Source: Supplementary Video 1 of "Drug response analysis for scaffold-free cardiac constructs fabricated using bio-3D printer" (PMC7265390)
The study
The authors bio-print spheroids of human iPSC-derived cardiomyocytes (iCell2, 50%), umbilical vein endothelial cells (25%) and dermal fibroblasts (25%) onto a needle array to make a three-layer tubular construct without scaffold. They film the needle tips and use their movement as an indicator of contractile force.

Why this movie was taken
It is part of testing the readout with electrical pacing. One construct, still on its needle array, is filmed through a stereomicroscope; the needle tops are what the tracking software follows. There is no fluorescent reporter. Single panel, with the condition printed at the top: the first frame reads "spontaneous contraction" and the last "2 Hz electrical stimulation"; the caption also lists 1 Hz. Pulses are bipolar, 20 V, 10 ms long. Constructs are normally used after 7 days on the array. The camera is stated to run at 30 frames per second; no clock or scale bar is visible in the frames seen, and playback speed is not stated.

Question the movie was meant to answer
How do the construct's beating and the movement of the needle tips compare between no stimulation and each stimulation frequency?

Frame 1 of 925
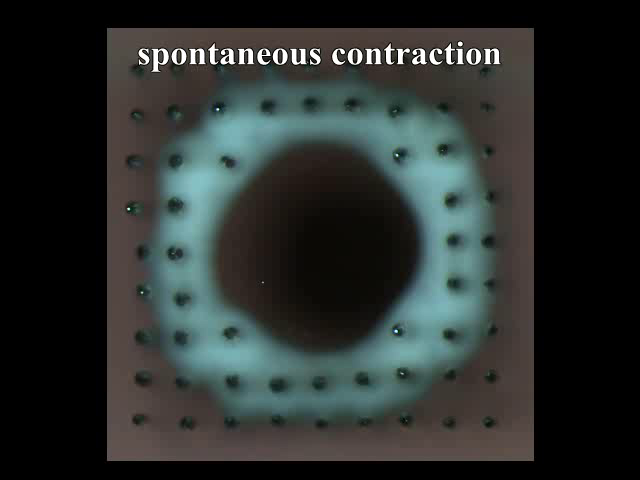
The system is a small ring of engineered human heart muscle, seen end-on with the needles that held its spheroids still running through the wall. Half of the cells seeded were iPSC-derived cardiomyocytes, which supply the force; fibroblasts probably supply matrix and steady tension, and endothelial cells may support tissue organisation. In such cardiomyocytes, spontaneous depolarisation admits calcium, which triggers further release from internal stores and lets myosin pull on actin; gap junctions carry the excitation from cell to cell. If the spheroids are coupled, the wall should shorten as a unit and bend the needles, whose elastic recoil helps it re-lengthen. Tip displacement therefore reports force indirectly.

Here the tissue is unpaced, so any beat comes from its own pacemaking cells. The spheroids appear to have merged into one continuous wall around an open, rounded lumen, a shape that suggests compaction under tension, although the tissue lies out of focus and faint seams could be hidden. One frame cannot tell whether the muscle is contracted or relaxed, and uneven tip spacing may reflect resting tension or simply needle alignment. Pacing will test whether imposed pulses capture this rhythm, and whether a faster rate changes how far each beat pulls the tips.

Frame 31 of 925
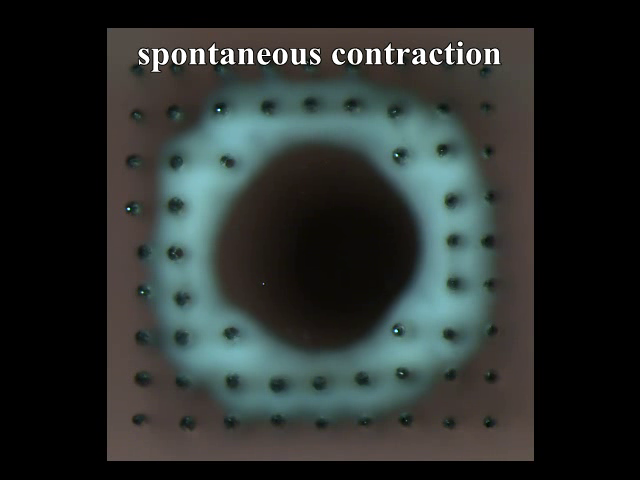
The muscle ring makes a spontaneous, whole-wall beat. It rests for about half a second, then from about frame 16 the wall presses inward all round, flattening the lumen's corners and narrowing its opening by about 2%. Shortening reaches its plateau within roughly 0.2 seconds at real-time playback, and by the current frame the wall has given back about a third of it. Needle tips in the wall move with it, those at the corners by about 1 to 4% of the needle spacing, while needles outside the tissue stay still, so this is not camera drift.

The quick, near-simultaneous onset suggests that the spheroids are electrically coupled: pacemaking cells reach threshold, the action potential spreads through gap junctions, and calcium release lets myosin pull almost together. Tips along one straight side hardly move. Around a curved wall, tension should pull inward most where the wall bends, whereas a needle midway along a straight run is pulled almost equally from both sides, which would explain the difference.

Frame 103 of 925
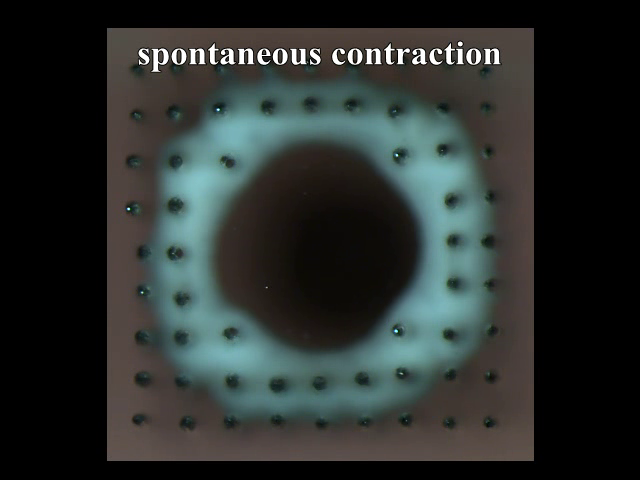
The muscle ring finishes relaxing from its first beat, rests, and begins the next. The wall eases back to rest by about frame 43, some 0.6 seconds after its peak at real-time playback, as calcium is pumped back into stores, cross-bridges detach, and bent needles and stretched matrix restore the length. It then lies still for nearly two seconds, with wall tips and lumen outline steady. In the last two or three frames the wall starts inward again, and the corner tips have already covered about a third of their previous pull.

This onset comes about 86 frames after the first, or 2.9 seconds, which would be a rhythm of about 21 beats a minute if it repeats. Relaxation takes longer than contraction, as expected when calcium removal limits it. The long pause is probably slow diastolic depolarisation in the pacemaking cells. A rhythm this slow leaves room for faster imposed pulses to take over.

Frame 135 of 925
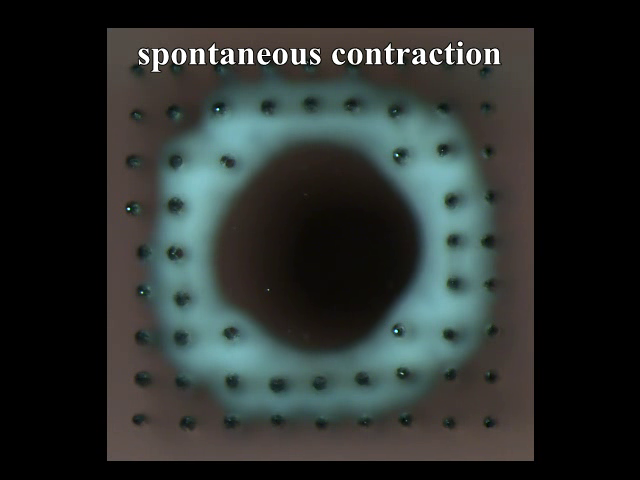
The muscle ring completes its second spontaneous beat. From the onset already under way, the wall reaches full shortening by about frame 107, holds it to about 113, and is nearly back at rest length by frame 123, where it stays to the current frame. The lumen narrows by about 2.5 to 3% at the peak and its corners flatten; the corner tips are pulled as far as in the first beat, within a few per cent.

That similarity suggests the cardiomyocytes release a comparable amount of calcium each time, which a long rest between beats would allow by giving stores time to refill and channels time to recover. Shortening stays above half of its peak for about half a second at real-time playback, a slow twitch. A speck in the lumen fluid keeps creeping one way with no visible jolt as the wall squeezes, probably because fluid escapes through the open ends of the tube.

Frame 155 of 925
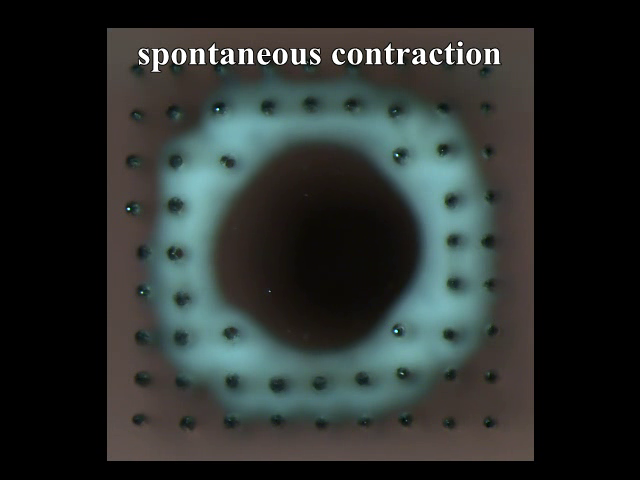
The muscle ring is in diastole: wall tips and lumen edge stay at rest length for the whole interval, with no inward movement. With calcium low and few cross-bridges cycling, passive tension from matrix and non-muscle cells is balanced by the needles' stiffness. A speck in the lumen fluid keeps creeping slowly in one direction, so this drift continues without any wall motion to drive it and is probably gentle convection.

At real-time playback this is two-thirds of a second of a pause that began near frame 125. Rest is expected here if the 86-frame spacing of the first two beats holds, because the next onset would not fall until about frame 188.

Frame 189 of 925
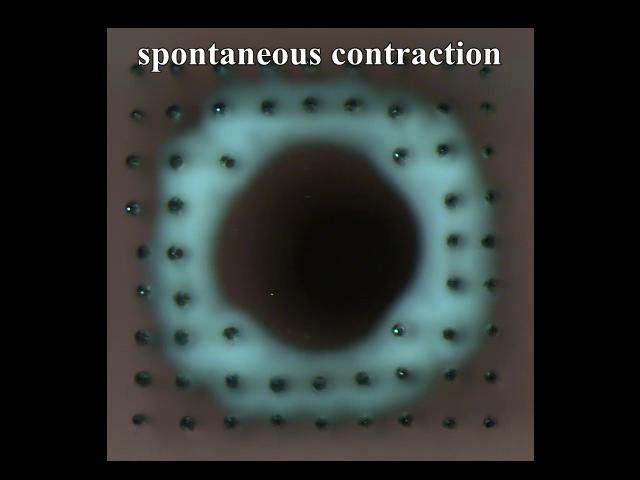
The muscle ring rests until about frame 186 and then starts its third spontaneous beat. By the current frame the wall has begun to press inward, the lumen's corners are slightly flatter, and the corner tips have covered about 40% of their usual pull. The onset comes about 85 frames after the previous one, or about 2.8 seconds at real-time playback, so the tissue has a regular intrinsic rhythm near 21 beats a minute.

Regularity over two intervals suggests that one pacemaking focus, or a group of well-coupled cells, leads the ring each time. The rate is slow for human iPSC-derived cardiomyocytes; electrically coupled fibroblasts might slow diastolic depolarisation, and cool medium would too, since beating in such cells slows as temperature falls (PMC10098744). The specks in the lumen fluid drift on without a jolt as the wall moves.

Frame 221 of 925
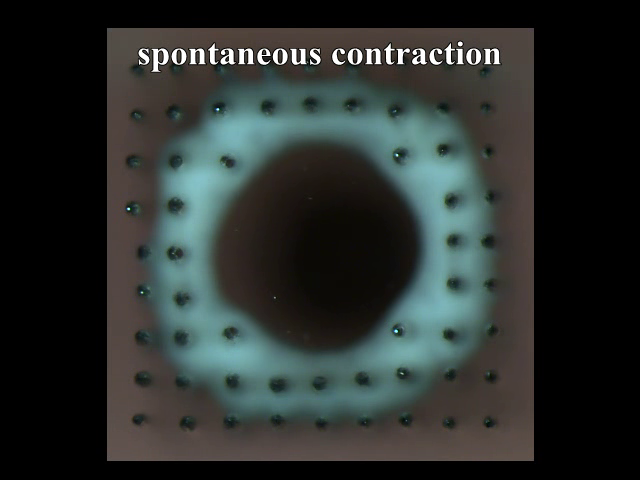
The muscle ring completes its third spontaneous beat. The wall reaches full shortening by about frame 193, holds it to about 199, and eases to rest by about frame 215, staying there to the current frame. Corner tips on different sides of the ring move inward together, while needles outside the tissue hold still, and their pull matches that of the first two beats within a few per cent.

Contraction again takes about 0.2 seconds at real-time playback and relaxation about twice as long or more. Force rises as fast as calcium release and cross-bridge attachment allow, but it falls only as calcium is cleared and cross-bridges let go, helped by needle recoil. The lumen fluid's specks keep their one-way drift through the squeeze, so the beat moves little fluid past them that I can see.

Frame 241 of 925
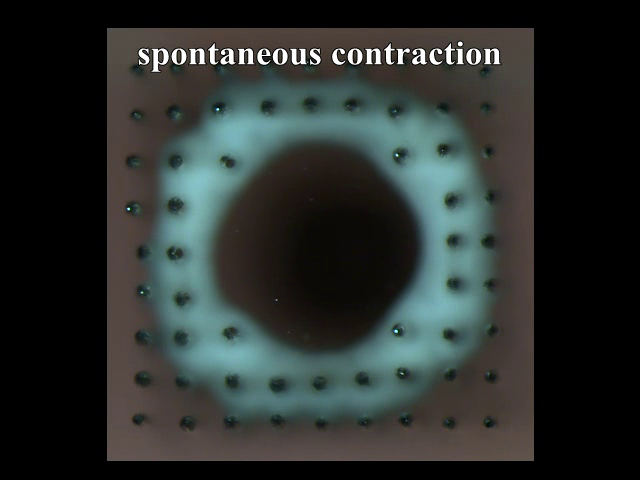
The muscle ring is in diastole again: its tips and lumen edge hold rest length throughout, and the specks in the lumen fluid only continue their slow one-way drift. At real-time playback this is about two-thirds of a second in the middle of the pause between beats, which the established spacing predicts, since the next onset is due near frame 274.

The wall returns to the same resting length after each beat and shows no slow creep inward or outward, so resting tension and the needles' elastic resistance seem balanced on this timescale. That is expected if fibroblasts and matrix carry most of the resting load, since their remodelling usually takes hours. It gives a steady baseline against which changes in beat size or incomplete relaxation during pacing can be read.

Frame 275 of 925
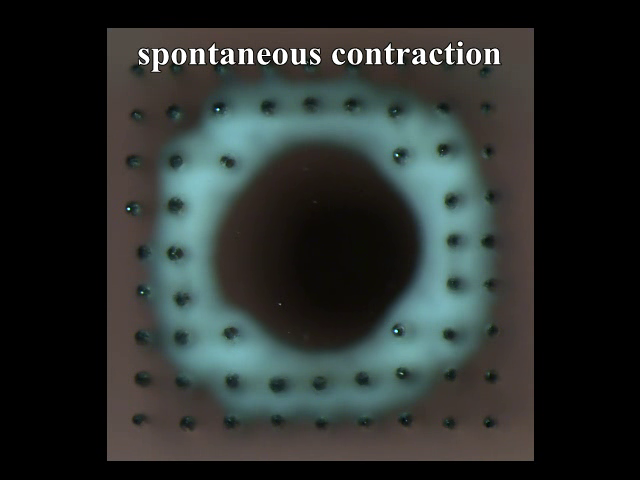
The muscle ring stays at rest for almost the whole interval, then starts its fourth spontaneous beat in the last frame or two: the lumen edge has just begun to narrow, and the corner tips have covered roughly a sixth of their usual pull. The timing fits the intrinsic rhythm, about 86 frames after the previous onset, so the pacemaking cells are again reaching threshold on schedule.

The specks in the lumen fluid move in roughly the same direction but at different speeds, with those closer to the wall barely moving. Fluid creeping past a stationary wall would do this, as would specks at different depths in a gentle convection current. Neither needs the muscle to pump, and the unequal speeds rule out simple camera drift. The drift carries on through both beats and pauses, so it says nothing about whether the wall is contracting.

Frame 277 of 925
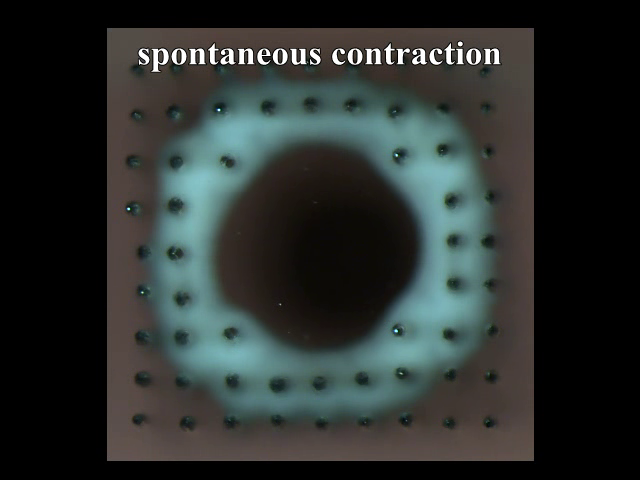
The muscle ring is in the fast upstroke of its fourth spontaneous beat. Over two frames, about 0.07 seconds at real-time playback, the lumen narrows by more than 1% of its area and the corner tips cover about half of their full pull, drawing toward the lumen from different sides of the ring. Opposed movement of this kind cannot be camera drift.

So much shortening in so little time means that many cardiomyocytes are being activated nearly together: the action potential has probably already swept the ring, calcium is rising, and cross-bridges are being recruited faster than they detach. An unsynchronised tissue would smear the upstroke over a longer time. These frames do not resolve where excitation starts or which way it travels.

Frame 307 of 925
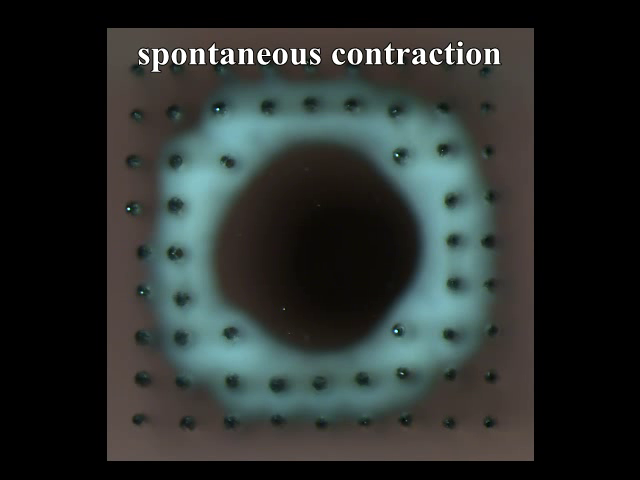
The muscle ring completes its fourth spontaneous beat and ends the interval at rest. The wall reaches full shortening at about frames 281 to 285, with the lumen narrowed by about 2.7%, then eases back to rest by about frame 301. The four peaks agree within a few per cent at the corner tips, so the unpaced tissue gives one beat about every 86 frames, or 21 a minute at real-time playback, with nearly constant force.

That constancy suggests that calcium stores refill fully and excitability recovers fully during the long diastole. The specks keep drifting smoothly through the squeeze. This is a useful reference for pacing: imposed pulses at 1 Hz would call for a beat nearly three times as often, leaving much less time for relaxation and refilling.

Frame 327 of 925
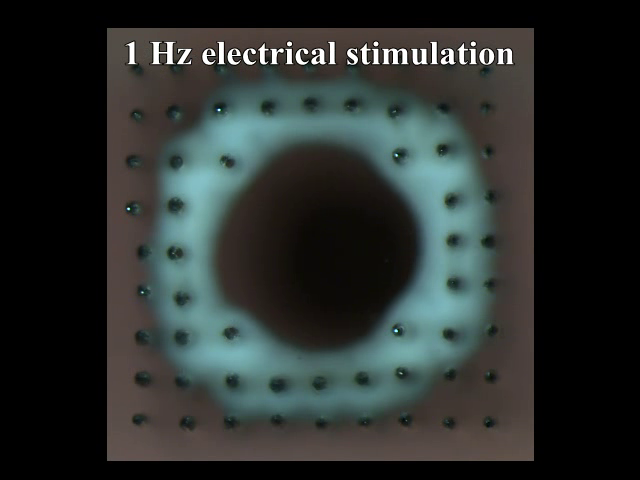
With 1 Hz pacing now on, the muscle ring contracts. The new recording opens with the wall finishing a relaxation and nearly at rest; from about frame 323 it presses inward, the lumen's corners flatten, and by the current frame the corner tips have covered most of their pull. Just before the label changes, the wall looks fully shortened for a few frames while the specks in the fluid change abruptly, so that is a join between recordings rather than a beat.

The upstroke is at least as quick as in the unpaced beats. A field pulse can depolarise cardiomyocytes throughout the wall almost together, instead of waiting for pacemaking cells to recruit them, so that their forces add in step.

Pulses are not marked, so capture must be judged from timing. It would need a beat about every 30 frames at real-time playback, against the 86-frame intrinsic rhythm.

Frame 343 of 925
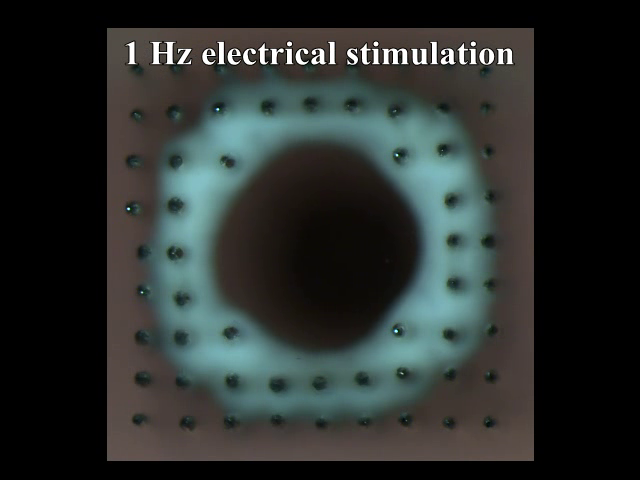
The muscle ring peaks and relaxes, completing one paced twitch. The wall reaches full shortening at about frames 329 to 333, with the lumen narrowed by about 2%, then eases quickly and is close to rest by the current frame. Corner tips on different sides swing back outward, while needles outside the tissue hold still.

As the cardiomyocytes repolarise and pump calcium back into stores, cross-bridges detach, and bent needles and stretched matrix pull the wall back to length. The twitch stays above half its peak for about 0.4 seconds at real-time playback, somewhat shorter than the half second of the unpaced beats. Paced cardiac muscle commonly shortens its action potential and twitch as the rate rises, which would help keep diastole open.

If the pulses have captured the tissue, the next contraction should come around frame 355, far sooner than the intrinsic rhythm would allow.

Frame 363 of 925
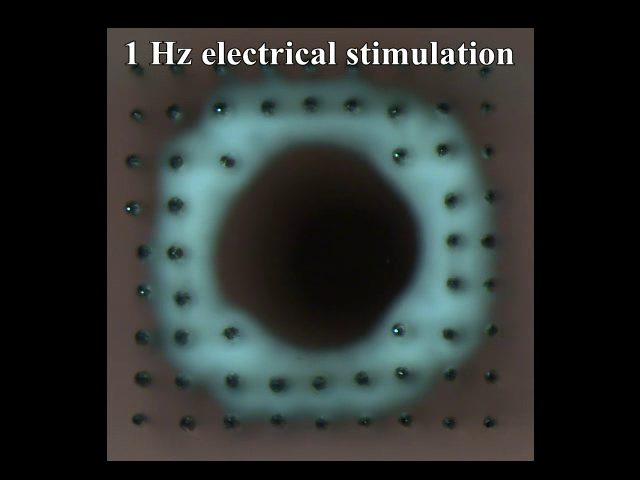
The muscle ring contracts a second time, when 1 Hz capture predicted. The wall holds its resting shape to about frame 352, then presses inward at all its corners, reaching full shortening by about frame 359; at the current frame it is still near that peak. Corner tips on opposite sides of the ring lie nearer the centre, while needles outside the tissue hold still, so the wall is shortening all round.

The onset follows the previous one by about 30 frames, one pacing interval at real-time playback and only about a third of the 86-frame intrinsic cycle. That is strong evidence that pulses, not the tissue's own pacemaking cells, now trigger each beat. The intrinsic pacemaking cells are presumably excited and reset before they reach threshold by themselves.

This beat is a little weaker than the one before and rises slightly more slowly, which may mean that calcium stores or release channels have not fully recovered in the shorter diastole.

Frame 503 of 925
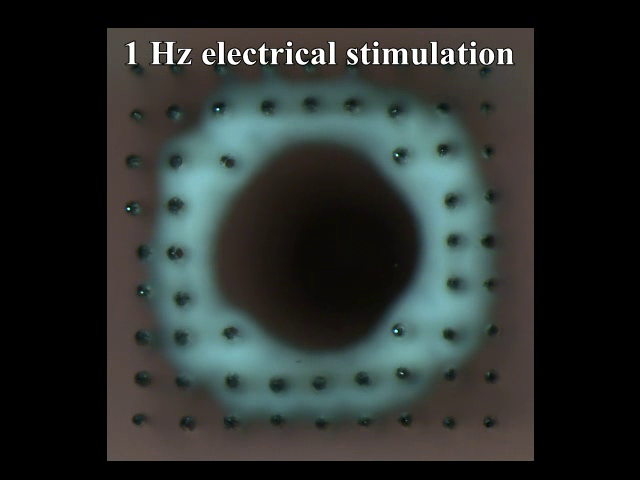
The muscle ring now beats once per pulse. After relaxing from the previous contraction it makes four more complete twitches in this interval, with onsets near frames 383, 413, 443 and 473, and is at rest or just beginning to move at the current frame. The spacing is 29 to 31 frames each time, so at real-time playback the tissue follows 1 Hz, nearly three times its intrinsic rate.

Each beat pulls the corner tips about four-fifths as far as an unpaced beat, and the lumen narrows by about 2% against roughly 2.5%. Shorter rest probably leaves calcium stores slightly less full. Movement takes up about two-thirds of the cycle, yet the wall regains nearly its full resting length before the next beat.

Stronger, briefer beats seem to alternate with weaker, longer ones, differing by about a tenth in tip pull. This could be mild mechanical alternans, though so small a regular difference might also come from video compression.

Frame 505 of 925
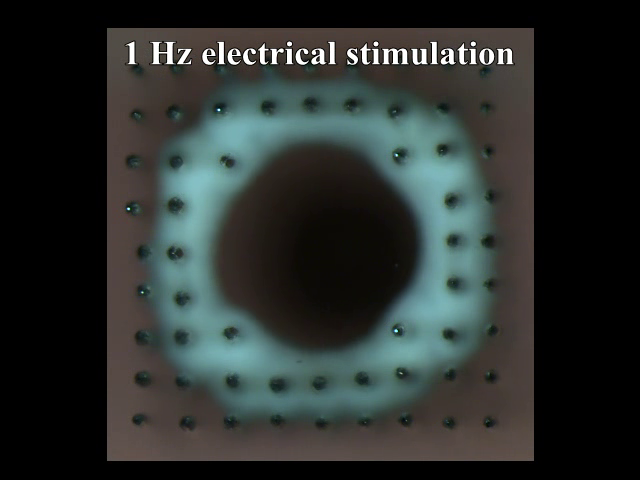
The muscle ring begins another contraction, on schedule for 1 Hz capture: about 30 frames after the last onset and about 150, five pacing intervals at real-time playback, after the one near frame 355. In these two frames the lumen narrows by more than 1.5% of its area and the corner tips cover more than half of their usual pull, drawing inward from different sides of the ring.

So steep a rise, in under a tenth of a second, is expected if the pulse depolarises cardiomyocytes throughout the wall together, so that calcium release and cross-bridge recruitment are nearly synchronous. The intrinsic rhythm seen without pacing was nearly three times slower, so one beat per pulse is the only simple reading, even though the pulses themselves are not marked.

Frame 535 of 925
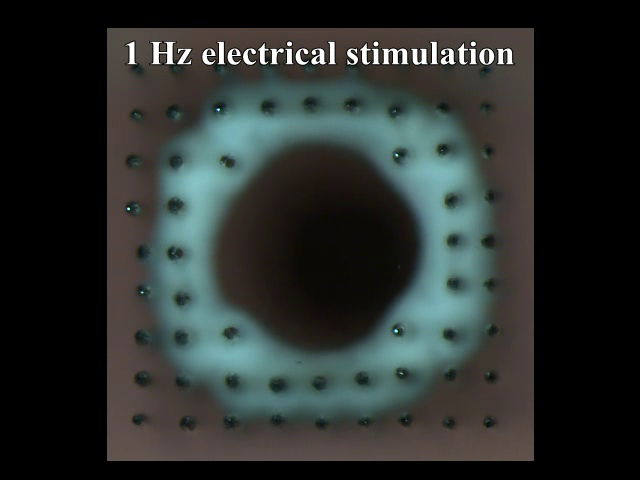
The muscle ring goes through one complete paced cycle. The wall finishes shortening by about frame 509, with the lumen narrowed by about 2%, eases back to rest by about frame 525, pauses briefly, and starts the next beat within the last two or three frames. That is why it ends in nearly the same early phase of contraction as it began: 30 frames is one 1 Hz cycle at real-time playback.

The cardiomyocytes therefore release calcium, clear it and recover excitability within each second, with a short diastole to spare. This twitch is among the stronger paced ones and shows no weakening since pacing began. The fluid in the lumen shows no visible surge in time with the squeeze, probably because it can escape through the open ends.

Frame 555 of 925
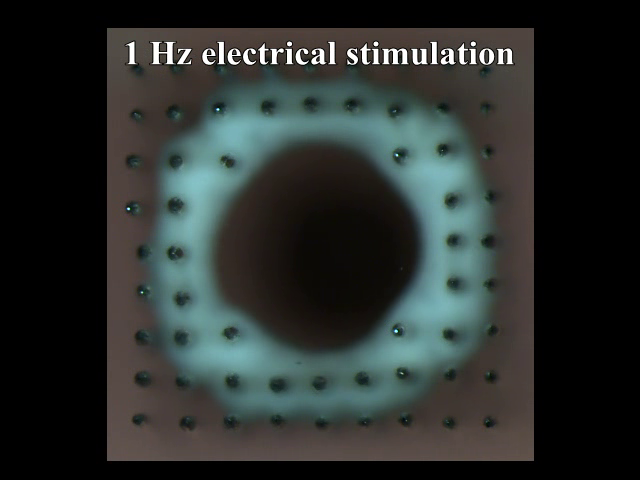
The muscle ring peaks and relaxes in another paced twitch. The wall reaches full shortening at about frames 539 to 543 and then eases, regaining almost all of its resting length by the current frame, as corner tips on different sides swing back outward. The tip pull is slightly smaller than in the previous beat, while the shortened phase lasts longer, continuing the strong-brief, weak-long alternation suggested earlier.

A weaker but longer twitch would fit a smaller calcium release paired with a longer action potential, but tip motion cannot show either, and the difference is small. Relaxation ends about 0.7 seconds after the presumed pulse at real-time playback, so even the slower twitch leaves some diastole before the next pulse, due near frame 565. Little such margin would remain if the interval between pulses were halved.

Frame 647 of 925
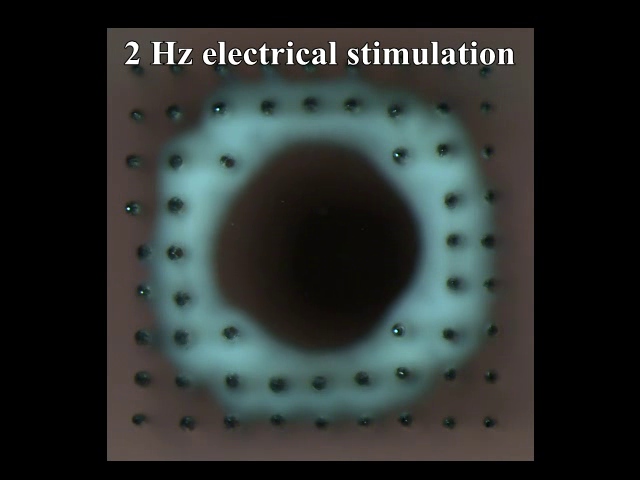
Pacing moves from 1 Hz to 2 Hz, and the muscle ring follows. Two more 1 Hz twitches come near frames 565 and 595; after the recording changes at about frame 618 the wall is already slightly shortened by a weak contraction, eases, and then makes a clear beat from about frame 631 to 645. The current frame catches it relaxed just before another beat. The new spacing is about 15 frames, or 2 Hz at real-time playback.

The clear 2 Hz beat pulls the corner tips only about half as far as a 1 Hz beat and is over sooner. With half the time between pulses, calcium stores probably refill less and release channels recover less, so fewer cross-bridges form. Between beats the tips also stay slightly drawn in, which suggests that relaxation is being cut short by the next pulse.

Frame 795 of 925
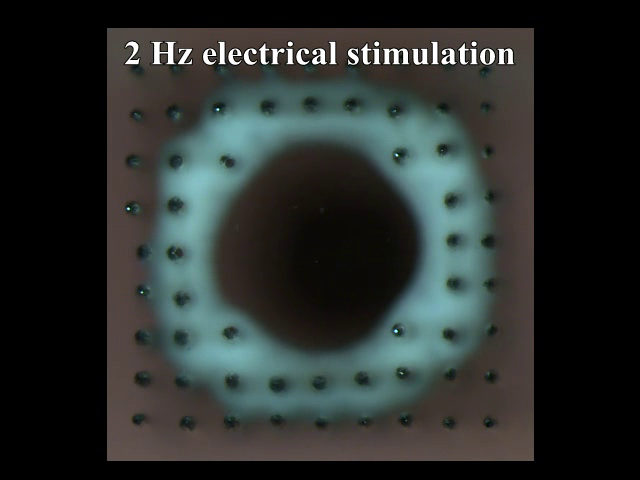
The muscle ring keeps following 2 Hz pacing, with about ten beats in this interval spaced about 15 frames apart, one per pulse at real-time playback. The beats are small and uneven: tip pull averages about 40% of an unpaced beat, or half of a 1 Hz beat, and ranges from about a sixth to nearly two-thirds of the unpaced pull. Early on, strong and weak beats roughly alternate; later the order is less regular.

Every pulse still excites the tissue, so force rather than capture is what fails. Force also falls with rate in single iPSC-derived cardiomyocytes, where it is attributed to their immaturity (PMC10487756). Uneven beats would fit alternans, in which a strong calcium release leaves too little recovered for the next, or partial capture in which some cells miss alternate pulses.

Between beats the corner tips stay drawn in by about a fifth of an unpaced pull. This residue does not grow, so relaxation is incomplete but stable.

